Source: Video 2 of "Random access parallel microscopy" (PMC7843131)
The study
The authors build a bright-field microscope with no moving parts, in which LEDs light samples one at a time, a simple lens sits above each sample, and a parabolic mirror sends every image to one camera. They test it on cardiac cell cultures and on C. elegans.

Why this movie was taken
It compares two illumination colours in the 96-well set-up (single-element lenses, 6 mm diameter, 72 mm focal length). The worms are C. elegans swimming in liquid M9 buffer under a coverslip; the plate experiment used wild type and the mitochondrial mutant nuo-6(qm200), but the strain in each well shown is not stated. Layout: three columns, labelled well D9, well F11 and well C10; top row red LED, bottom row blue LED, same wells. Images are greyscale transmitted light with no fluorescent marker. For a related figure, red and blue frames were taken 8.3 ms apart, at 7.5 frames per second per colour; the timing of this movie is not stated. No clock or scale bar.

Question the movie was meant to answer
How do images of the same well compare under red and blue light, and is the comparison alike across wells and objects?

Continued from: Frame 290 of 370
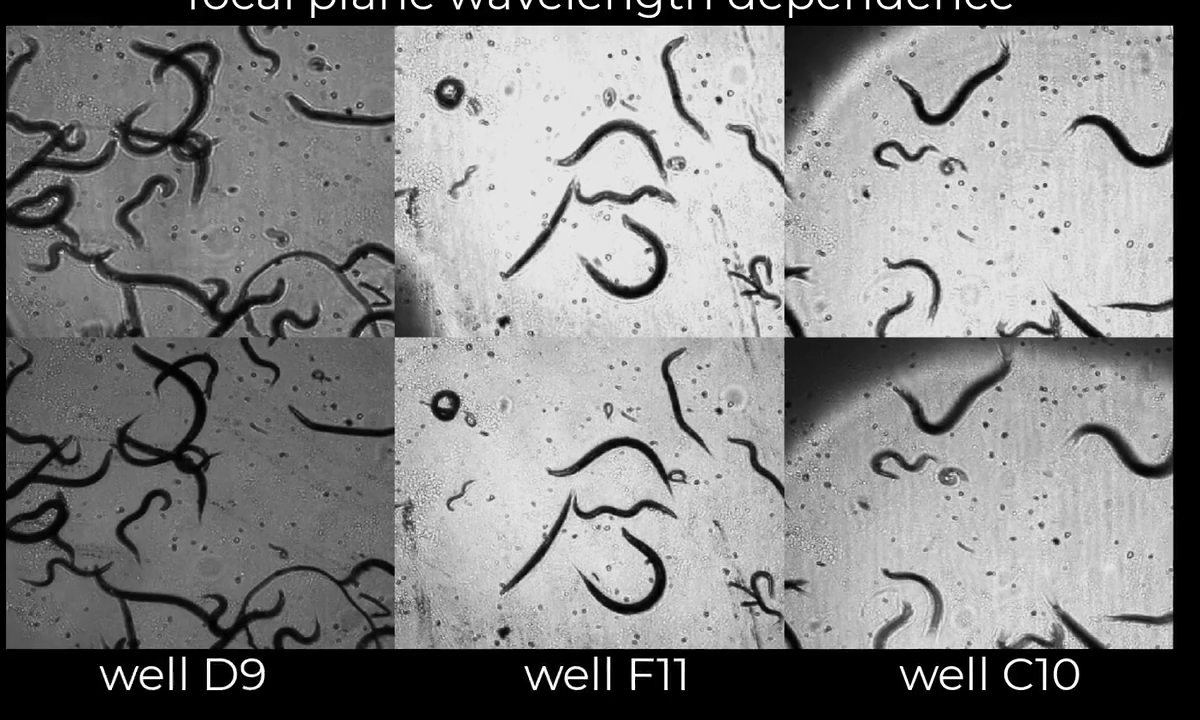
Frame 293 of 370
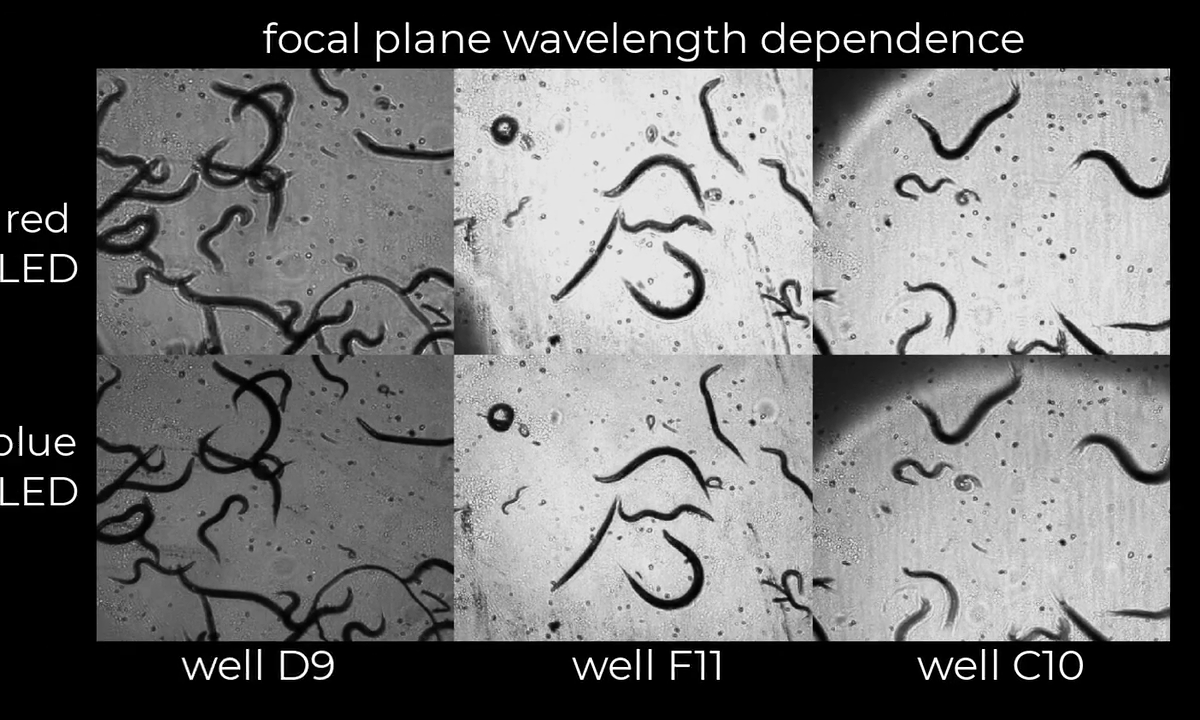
None of the worms changes posture. The F11 adults keep their U and arch, the central D9 adult its broad C, and the hooked C10 worm its bend beside the coiled larva, so playback still holds one phase of the swimmers' body-wall muscle waves. This stretch still says nothing about which animals are active.

With all three wells and both rows now in view, each worm serves as its own control: strain, age and muscle state are the same under both colours. The thick C10 animal with the deep trough fits the pattern in its well, its trunk sharply bounded under red and softer under blue, while D9 bodies are again thinner and cleaner under blue. A general effect of blue light on worm tissue should act the same way in every well, so this reversal fits better with the wells sitting at different focal heights. Apparent body thickness is therefore a poor measure of growth or age here unless focus is matched.

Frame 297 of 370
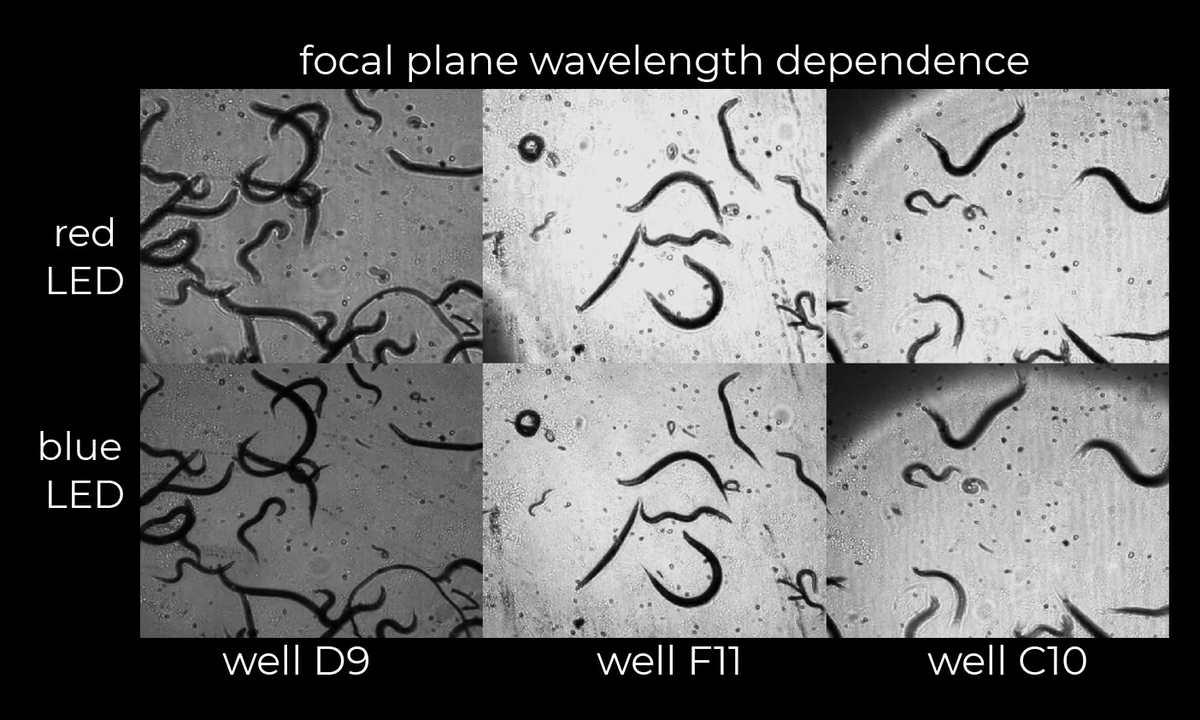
None of the worms changes posture. The F11 adults keep their U and arch, the central D9 adult its broad C, and the hooked C10 worm its bend beside the coiled larva. Playback therefore still holds one phase of the swimmers' body-wall muscle waves, and this interval adds nothing on muscle activity, fatigue or viability.

One point about individual animals can be made from the held moment. In F11 the straight worm and the wavy worm, both fixed in shape while their neighbours swam, meet nearly end to end under both colours. Red light leaves the meeting tips pale and hard to separate, so the pair could be misread as one sharply kinked animal. Their different bends and earlier inactivity suggest two worms whose muscles were not beating then, but not why. Quiescence, poor condition and death all remain possible, and only renewed motion could narrow that down.

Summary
*C. elegans* swims by contracting body-wall muscle on one side while relaxing the other, and segment-to-segment coupling, including stretch feedback, is known to carry the bend along the body. Here, adults and slender, probably larval, worms share wells. The animals move on screen only from about frame 55 to frame 127; before and after, playback holds a single image, and within that stretch every third frame repeats. It contains some 50 distinct exposures. The lower F11 adult beats about five times, roughly seven to twelve exposures per cycle. Bends begin at the blunter end and pass through mid-body to the tapered end, probably the tail, clearly at frames 58–67 and again at 110–127, which fits head-to-tail propagation. Its deep bends fall on one side until about frame 113, when it first arches strongly the other way. The straight worm beside it, the angular worm and slender tangle in F11, and the hooked worm and V-shaped adult in C10 barely change, while another slender F11 worm winds slowly into a tight coil.

The shared stop after frame 127 lasts to the end and says nothing about fatigue or viability. Without a clock no beat rate can be given, and nothing here identifies strain.

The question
The movie answers this partly. The two colours record the same postures but differ in sharpness, and the difference is not alike across wells. Blue gives thinner, cleaner bodies in D9 and most of F11 (frames 123, 280, 297). In C10 red is sharper, while blue softens the V-shaped adult and the coiled larva (226, 280, 297). On large, well-separated bodies the blurred edge is about a third to nearly a half narrower under blue for a D9 and an F11 worm, and about a third wider under blue for two C10 adults. These figures are rough, because blue images are darker and clip to black inside some bodies. Objects differ too: small larvae lose detail before adults do. Still worms blur as well, so motion is not the main cause. Wavelength-dependent focus with different sample heights fits best and matches the title shown from the start, but no focus series tests it directly.

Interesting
1. Swimming and immobile worms share F11. Several held their shape while neighbours went through about five beats, so a well average could hide separate states: quiescence, poor condition or death. Wild-type quiescence in liquid can last minutes (PMC2834598), far longer than the few beats shown. The difference is clear, the cause unknown. Longer timed recordings, a touch or light stimulus and a viability dye would separate these.

2. The slender F11 worm tightened from an S through a figure-eight into a ring (frames 55–112) while its neighbours beat several times, and did not reopen. The pale body that emerged from the ring was a larva caught in it. Sustained one-sided contraction, perhaps from unbalanced motor drive, is possible. I am confident the coiling was slow, but unsure why. Tracking curvature with calcium imaging of dorsal and ventral muscle, then moving the worm to fresh buffer, would test it.

3. Several C10 worms have brush-like tips, some under both colours. The edge adult's tip was a smooth point at frame 54 and split within two or three exposures, as the tip turned. This points to aberration that depends on position or orientation, and makes cuticle damage or stuck material less likely for that worm. Confidence in a biological cause is low. Re-imaging the same worms near the lens axis, in focus and at higher magnification, would decide.

